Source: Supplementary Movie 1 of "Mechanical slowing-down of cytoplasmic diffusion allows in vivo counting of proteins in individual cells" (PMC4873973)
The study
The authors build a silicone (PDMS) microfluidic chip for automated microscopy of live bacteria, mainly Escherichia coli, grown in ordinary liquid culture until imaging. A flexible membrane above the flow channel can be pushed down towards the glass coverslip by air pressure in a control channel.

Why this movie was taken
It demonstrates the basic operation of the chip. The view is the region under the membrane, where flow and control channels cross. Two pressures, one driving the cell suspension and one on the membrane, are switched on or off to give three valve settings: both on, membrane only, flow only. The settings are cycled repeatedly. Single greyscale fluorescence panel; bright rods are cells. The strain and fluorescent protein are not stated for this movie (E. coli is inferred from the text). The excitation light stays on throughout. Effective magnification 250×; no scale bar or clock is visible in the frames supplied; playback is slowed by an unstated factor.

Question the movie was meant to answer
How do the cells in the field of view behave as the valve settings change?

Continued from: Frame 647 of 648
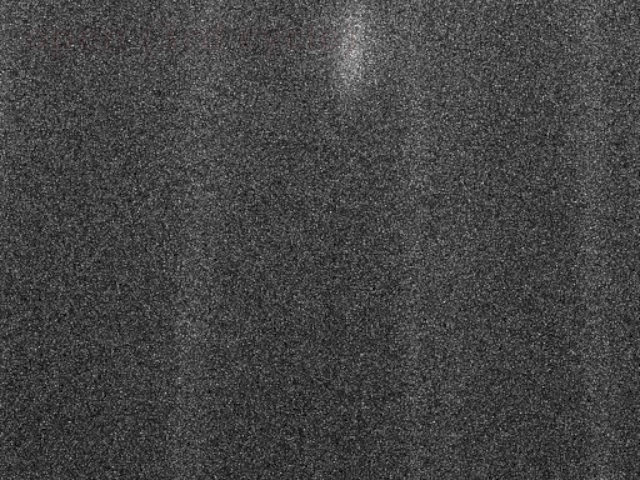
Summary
*E. coli* (species inferred) act here as passive, elastic rods whose movement depends on fluid drive, gap height and contact with glass, membrane and neighbours. With no clock, times are frame numbers; each camera exposure is repeated for about three movie frames. In half-open phases (by 41–73, about 200–311, about 437–533), probably with both pressures on, cells enter a narrow gap along a curved front, then spread as rafts and single rods. They slide and lodge unevenly, and held cells often catch others crosswise. In closed phases (about 83–133, 313–361, 541–589), probably with membrane pressure alone, clumps settle into a nearly single, static layer, and rods become about a fifth to a quarter wider. The layer slips upstream by a good part of a cell's width as the hold loosens, probably because the rising membrane draws fluid back. In open phases (from about 137, 365 and 593), probably with flow alone, held cells vanish between one exposure and the next. Suspended cells then probably cross as faint streaks. Two first-cycle rods stayed, then left one after the other shortly before 191. Growth and division were not evident; transport explains the changing numbers.

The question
Half-open cells enter, slow, lodge and move on; closed cells stop and are pressed flat; open cells are flushed and replaced by fast, unresolved traffic. The movie answers this clearly for trapping and clearing over three cycles. Frames 41–73, 287 and 533 show half-open behaviour, 111, 341 and 569 immobilisation, and 137, 365 and 593 flushing. It answers only partly how pressure causes this: membrane height and flow are not measured, and cuts may hide departures. The lowering of the membrane is only inferred, from streaks that narrow, a dark view and then slow rods (193–205, 413–443). Streaks at 193, 425 and 647 support continued flow, but single cells are not followed. Viability is not tested here; with a similar PDMS valve, several *E. coli* strains survived up to 20 psi, while one strain tended not to survive above 10 psi (PMC6200837).

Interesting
1. Rods widen by about 20–25% on closing, stay wide after their outlines sharpen, and begin to narrow on release (83–85, 311–313, 589). This is probably elastic flattening of the cell envelope, as seen under another pressed membrane (PMC4471898). Confidence is moderate to high for flattening, lower for its exact size, because focus also changes. Membrane-dye z-stacks at known pressures, followed by growth measurements, would test it.

2. Two rods survived the first flush, then left separately before 191; later flushes left none. This could be rare, weak adhesion, perhaps through fimbriae or flagella. I am fairly sure of the holding but unsure of its cause. Comparing mutants lacking each appendage on coated and uncoated glass, over many flushes, would test it.

3. Under half-open flow some rods stay lodged while neighbours slide past, and crosswise cells stack behind held ones (41–73, 287–311, 533). Local gap height, friction or surface differences could decide which cells lodge. I am confident of the pattern, not the cause. Tracking mixed strains and rod-shaped beads while mapping gap height would separate these, and show whether trapping biases the sampled population.

